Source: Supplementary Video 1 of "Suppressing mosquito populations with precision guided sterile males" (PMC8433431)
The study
The authors cross a mosquito line expressing Cas9 with lines expressing guide RNAs, so that chosen genes are disrupted throughout development in the offspring. One target is β-Tubulin 85D (βTub), a tubulin gene expressed specifically in the testes. The offspring are then examined and compared with wild type (WT).

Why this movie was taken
It is part of the validation of βTub as a target, comparing dissected male reproductive tissue from WT males and βTub mutants ("BTUB KO"; from the related figure, probably males carrying one copy each of Cas9 and guide RNA line #7). Testes and sperm are filmed in greyscale transmitted light with no fluorescent marker, probably on an upright Leica microscope. Four panels: left WT, right BTUB KO; top 10X, bottom 63X, as labelled. Time-lapse; frame interval, duration and scale bar are not given. The opening is faded, which is editing.

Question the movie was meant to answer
How do the contents of the testes, including any sperm, look and behave in βTub mutants compared with WT?

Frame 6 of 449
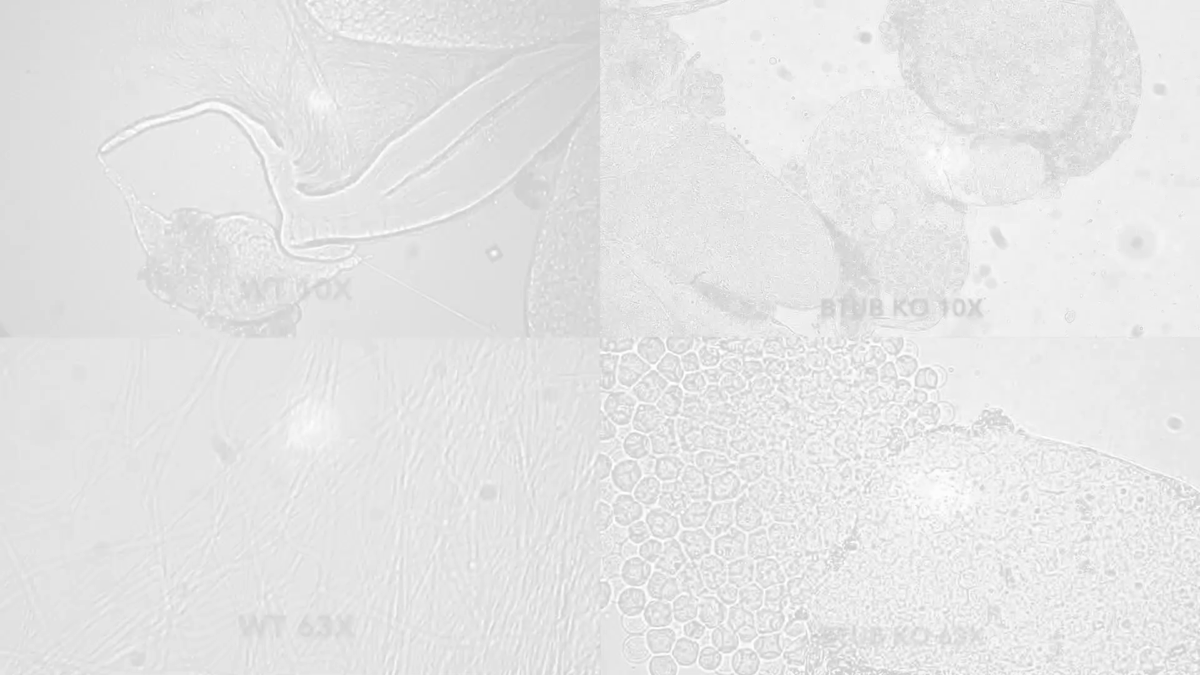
In a mosquito testis, germ cells develop in synchronous cysts: spermatogonia divide, spermatocytes go through meiosis, and round spermatids elongate into sperm that pass down the ducts. Elongation depends on microtubules, above all the axoneme, along which dynein drives the tail's beat. In Drosophila, the testis β2-tubulin also serves the meiotic spindle [PMC12652988], so losing βTub could block division, tail assembly or both. The movie tests how far germ cells get without it, and whether any sperm made can swim.

The WT male has completed spermatogenesis: at 10X fine threads stream out beside a broad tube divided lengthwise by a septum, and at 63X they resolve into long, slender sperm in loosely aligned bundles. The tube is probably the pair of seminal vesicles, which lie side by side and are filled with sperm in adult Aedes aegypti [PMC12217529]. If so, these are mature, stored sperm, and their alignment may come from packing and outflow as much as from shared cysts.

The mutant still forms rounded, cell-filled lobes, probably testis and associated glands, so the tissue is not simply empty. At 63X, round cells with granular interiors pack together beside a membrane-bounded mass, with no recognisable tails among them. They are probably germ cells stalled before elongation, although without a marker I can't tell spermatocytes from round spermatids, or rule out gland cells. The faded opening could hide sparse filaments, and one frame says nothing about beating.

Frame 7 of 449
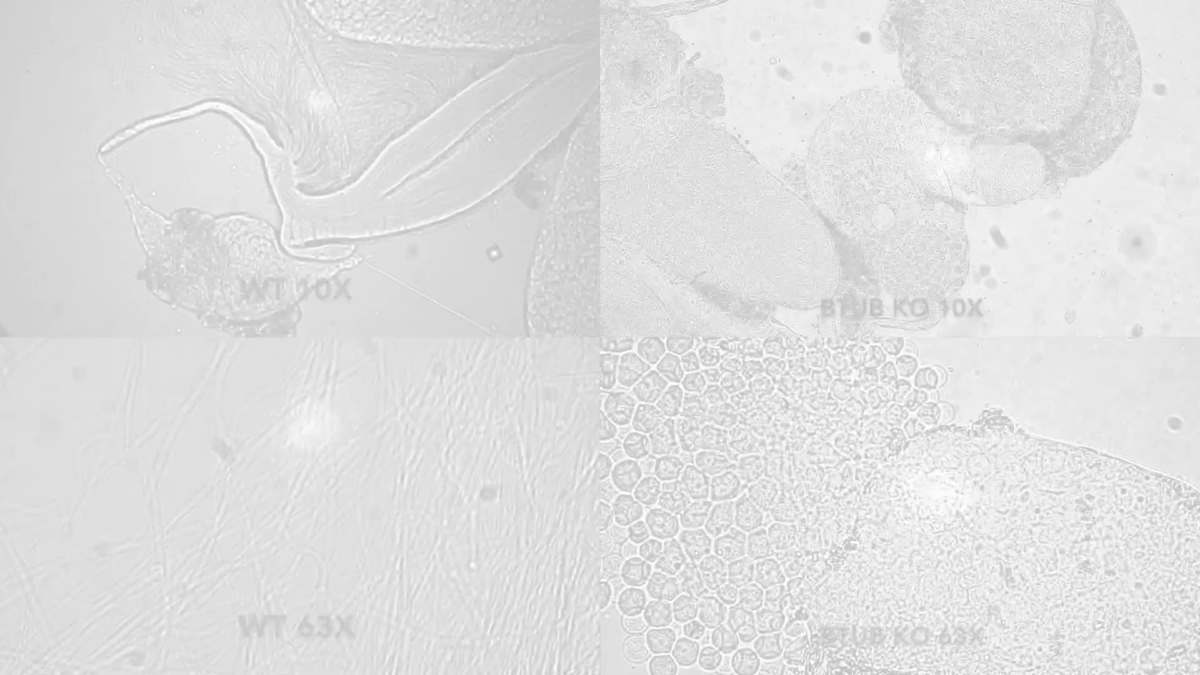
The WT sperm have not visibly changed. At 63X the bundles and the finer tails between them keep the same paths as in the previous frame; they only gain contrast as the opening fade lifts. So nothing yet says whether these flagella work. A flagellum bends when dynein slides neighbouring axonemal doublets unevenly along its length, so the test will be a tail that changes curvature while its neighbours stay put.

In the mutant, the round cells keep the same neighbours and outlines, and the cell-filled lobes at 10X are also unchanged. Because the WT sperm are equally still over this step, the mutant's stillness carries no information about motility. Clearer contrast still reveals no definite tails among the round cells, slightly strengthening the idea that they stalled before elongation.

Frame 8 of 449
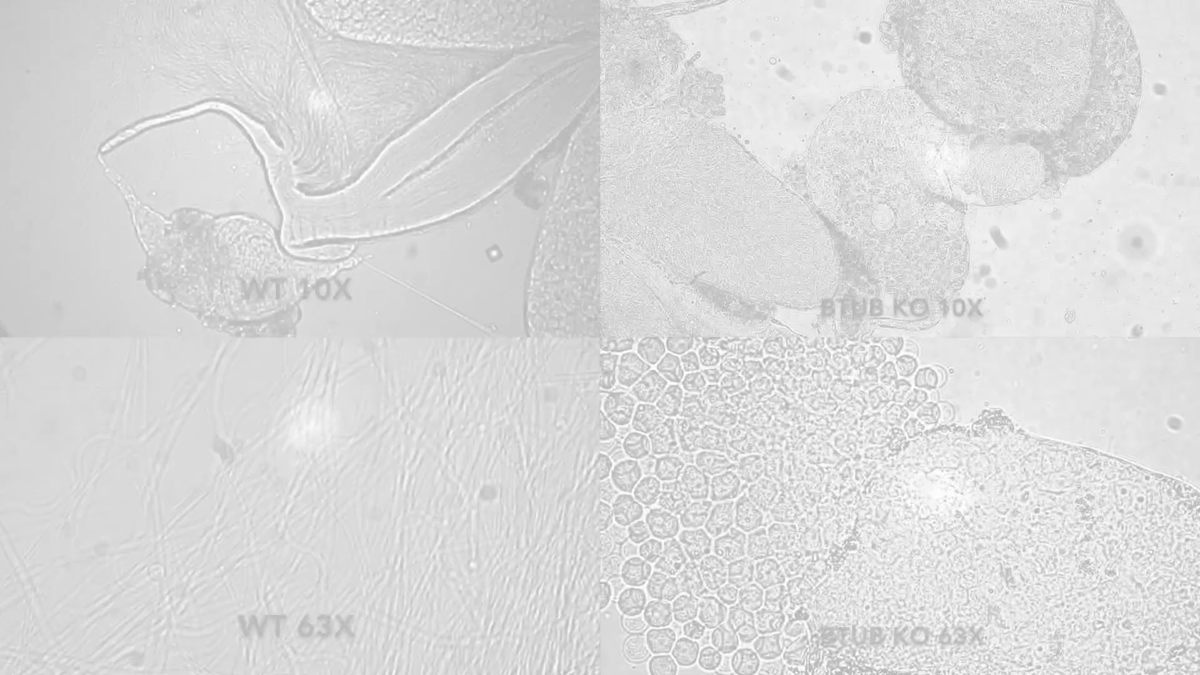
The WT sperm give a first hint of movement. At 63X the dense bundles keep their course, while some finer tails around them take slightly different curves. Uneven change with neighbours staying put would favour beating over drift, since flow would carry adjacent tails together. It is one small step, and the lifting fade also brings tails out of the background, so beating is only possible so far.

The mutant germ cells did not visibly change. Each round cell at the cluster's free edge keeps its outline and contacts, and the membrane-bounded mass keeps its contour; the sharper look is the fade lifting. No tail emerges as contrast improves, which is consistent with a block before flagella form, but does not say whether meiosis or elongation failed.

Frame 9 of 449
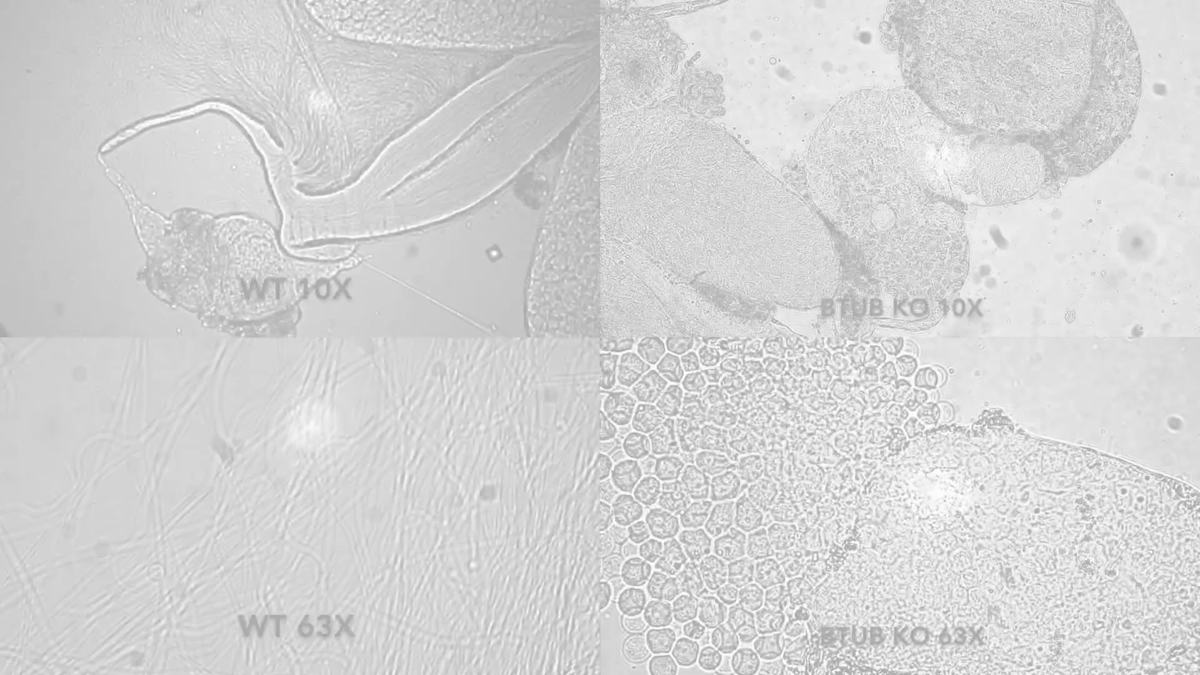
The WT sperm did not visibly change. At 63X the loosely packed flagella on the left and the dense bundles keep the paths they had one frame earlier, with only more contrast as the fade lifts. The small change at the previous frame therefore remains the only hint of bending, and neither beating nor local flow can be judged from it.

The mutant tissue did not visibly change. The round cells at the free edge keep their contacts, and the granules inside the membrane-bounded mass hold their places; since the WT sperm are just as still, this says nothing about paralysis. Better contrast still shows no recognisable tail, which fits failure to build flagella better than tails that are present but paralysed, though sparse or out-of-focus ones could be missed.

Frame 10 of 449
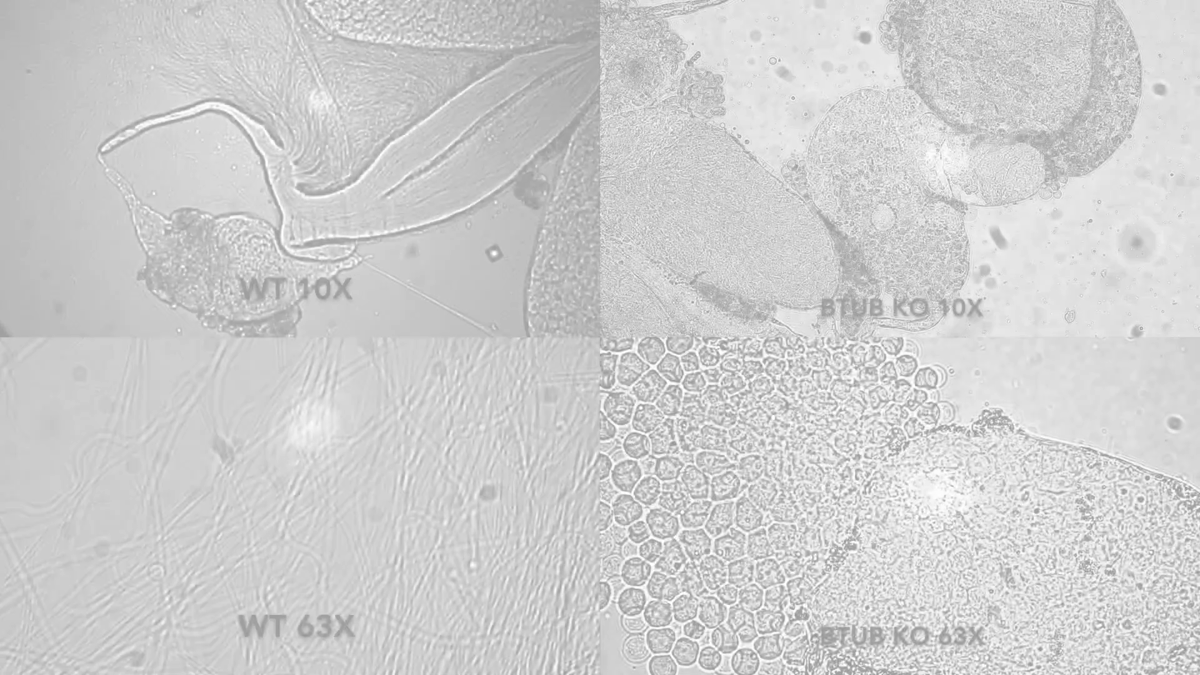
The WT sperm did not visibly change. The loosely packed tails and the dense bundles at 63X hold the same curves and crossings, so this step neither supports nor weakens beating. Specks that stay put here can't exclude local flow in any case, since they may be dirt in the optics.

The mutant germ cells and surrounding tissue did not visibly change; the stronger contrast is the fade lifting. The round cells at the free edge keep their contacts, and granules in the membrane-bounded mass hold their places. A short curved line inside that mass is also still, and is more likely a membrane fold than a flagellum. The probable block before tail assembly therefore stands, with its stage still unresolved.

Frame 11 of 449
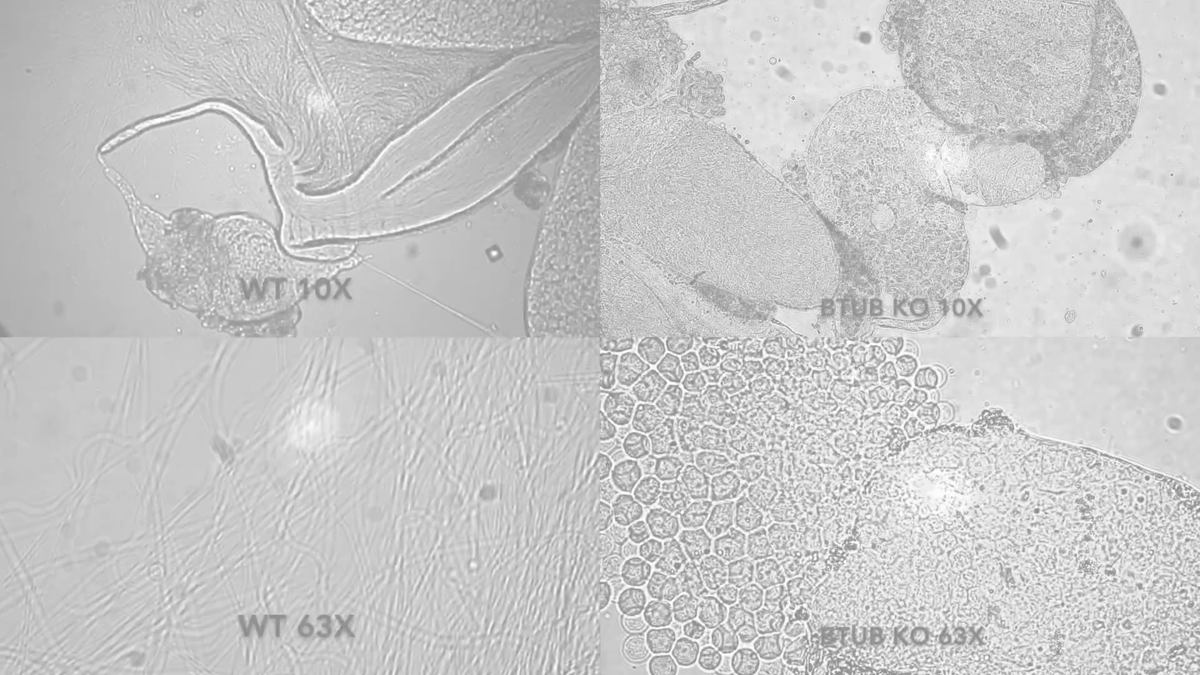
The WT sperm mass has rearranged. At 10X the curved, nested strands beside the tube follow somewhat different lines, while the tube and duct walls keep theirs, so the sperm are shifting relative to the tissue as they spread from it. Bending flagella or outflow from the opened organ could both do this. At 63X the sperm hold the same curves as in the previous frame, so they do not help to decide.

The mutant germ cells did not visibly change, and the stronger contrast is again the fade lifting. At the free edge of the cluster, two or three cells carry a pale, smooth rim on their outer side, either a membrane bleb or a second cell slightly out of focus. These rims neither grow nor retract, so there is no sign of active blebbing or of a tail pushing out. The case for a block before flagella form is unchanged.

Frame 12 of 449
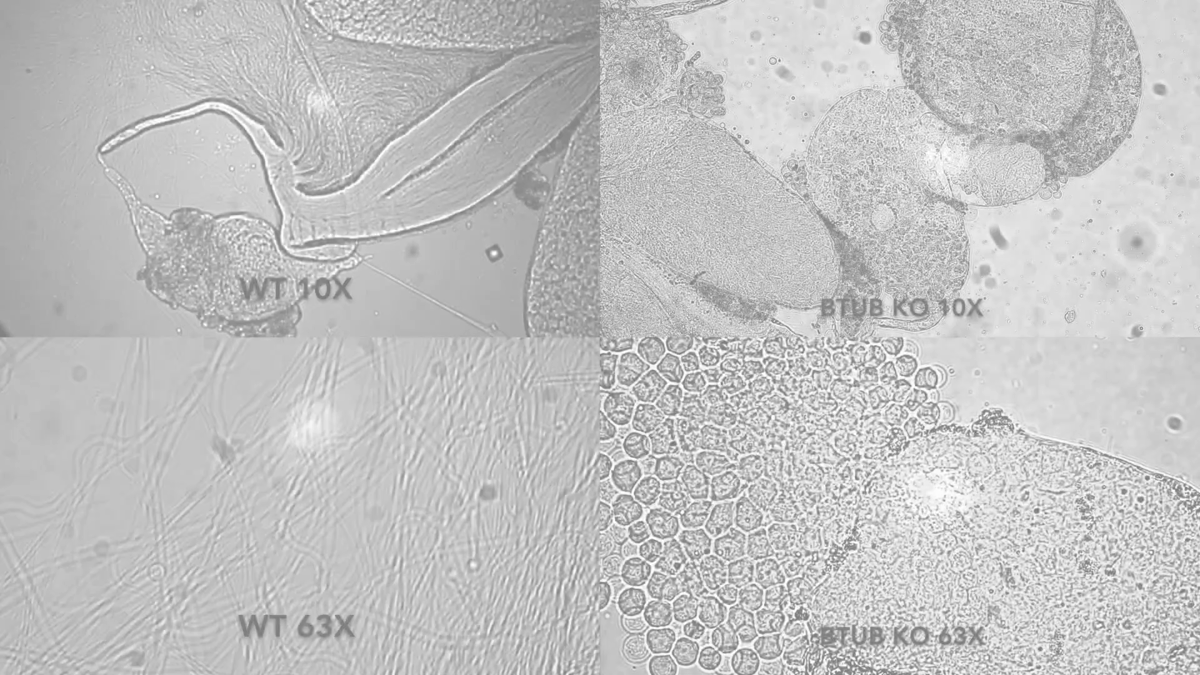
The mutant tissue did not visibly change; it only sharpens as the fade lifts. Round cells keep their contacts, the smooth rims on the edge cells neither grow nor retract, and granules in the membrane-bounded mass stay put. A faint, short, straight line or two just outside that mass could be mistaken for a tail, but it holds position and shape, and is too short to resemble the long WT flagella. It is more likely debris or a stray membrane thread. The absence of recognisable tails still fits germ cells that stopped before building an axoneme.

In the WT, the loosely packed sperm tails on the left at 63X again differ slightly in curve and crossing, while the dense bundles keep their course. That is consistent with continued flagellar bending, but the step is small and no single tail can be followed through a wave, so beating remains probable.

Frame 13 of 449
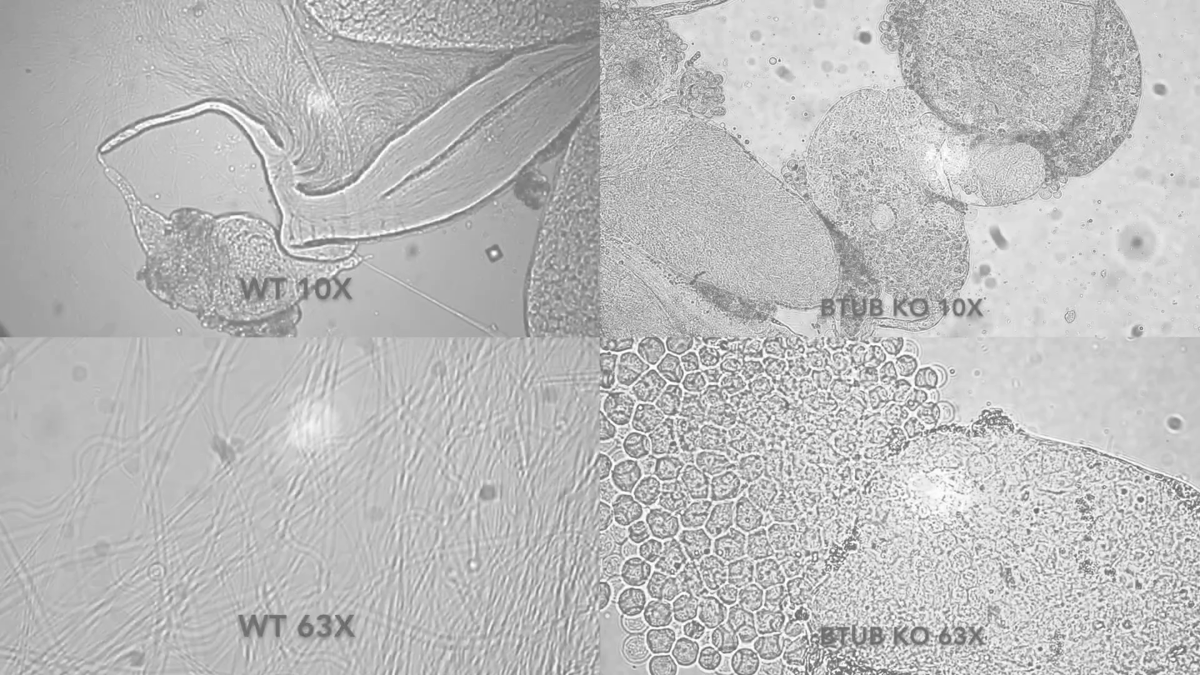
The mutant germ cells did not visibly change; the slight gain in contrast is the fade lifting. The cells at the free edge keep their contacts and smooth rims, and the granules and short curved line in the membrane-bounded mass hold still, as does the faint straight thread outside it. The packed round cells are similar in size and flatten against one another into polygons, while those at the edge stay rounder, as expected of soft, intact cells. That uniformity would suit germ cells that developed in step and halted at a similar stage, though gland cells can also be uniform. Their stillness says little about paralysis, because they show no tails to move.

The WT sperm tails at 63X also keep the curves and crossings of the previous frame, so flagellar beating remains possible but untested by this step.

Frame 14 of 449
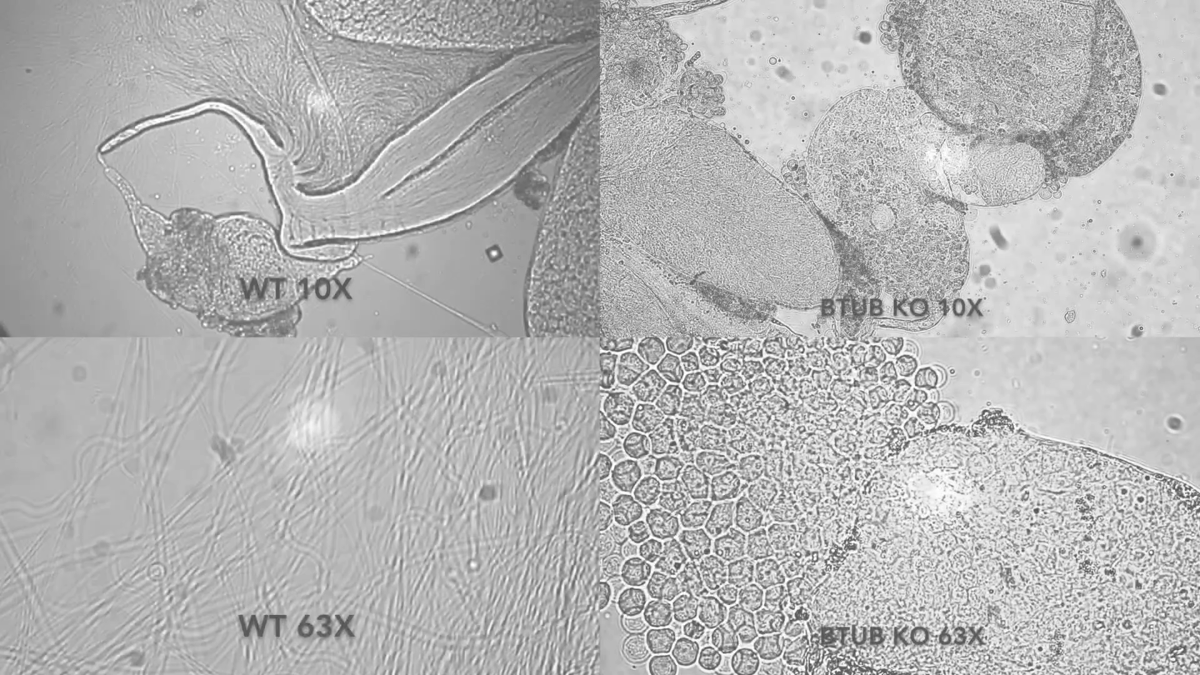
The mutant germ cells did not visibly change. The cells at the free edge of the cluster keep their contacts and smooth rims, and the thread just outside the membrane-bounded mass keeps its position and shape. At 10X, the mutant's lobes and the clear round vesicle inside one of them also hold still, and no stream of strands leaves the tissue as it does in WT. That absence at both magnifications fits a failure to make elongated sperm, although the two views may not sample the same tissue.

The WT sperm tails at 63X are also unchanged from the previous frame. The case for flagellar beating therefore rests on the few small rearrangements seen earlier, and is no more than suggestive. With no known time between images, stillness over so short a step can't tell us whether the beat is slow or merely finely sampled.

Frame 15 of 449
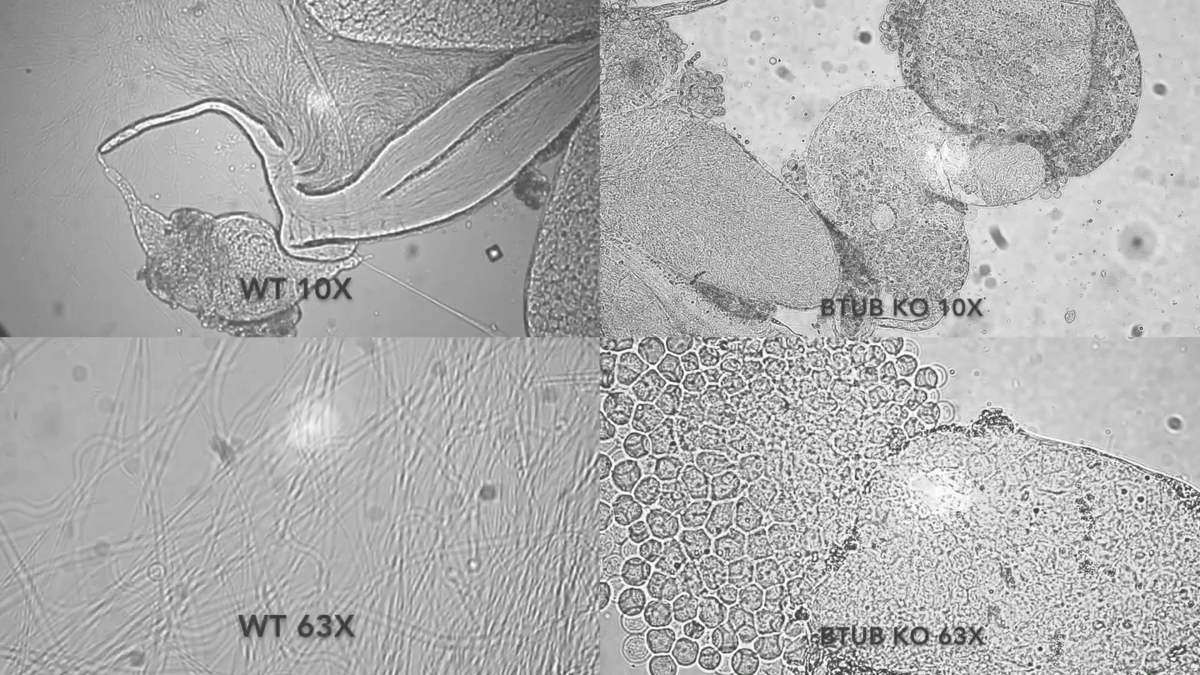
Neither the mutant tissue nor the WT sperm visibly changed over this step. The mutant's round cells keep their contacts and smooth rims at the free edge of the cluster, and the granules in the neighbouring membrane-bounded mass hold their places. Contrast is still rising, but it is already good enough to show cell borders and granules sharply, so the fade is a weaker excuse for missing tails. Their absence among these cells is therefore somewhat firmer evidence that flagella were never built, although the stage of the block is still open and out-of-focus tails could be missed.

In the WT, the long sperm tails at 63X keep the same curves and crossings, and the strands at 10X hold their pattern. This neither adds to nor removes the earlier hints of bending. A clear test would be one loose tail carrying a bend along its length.

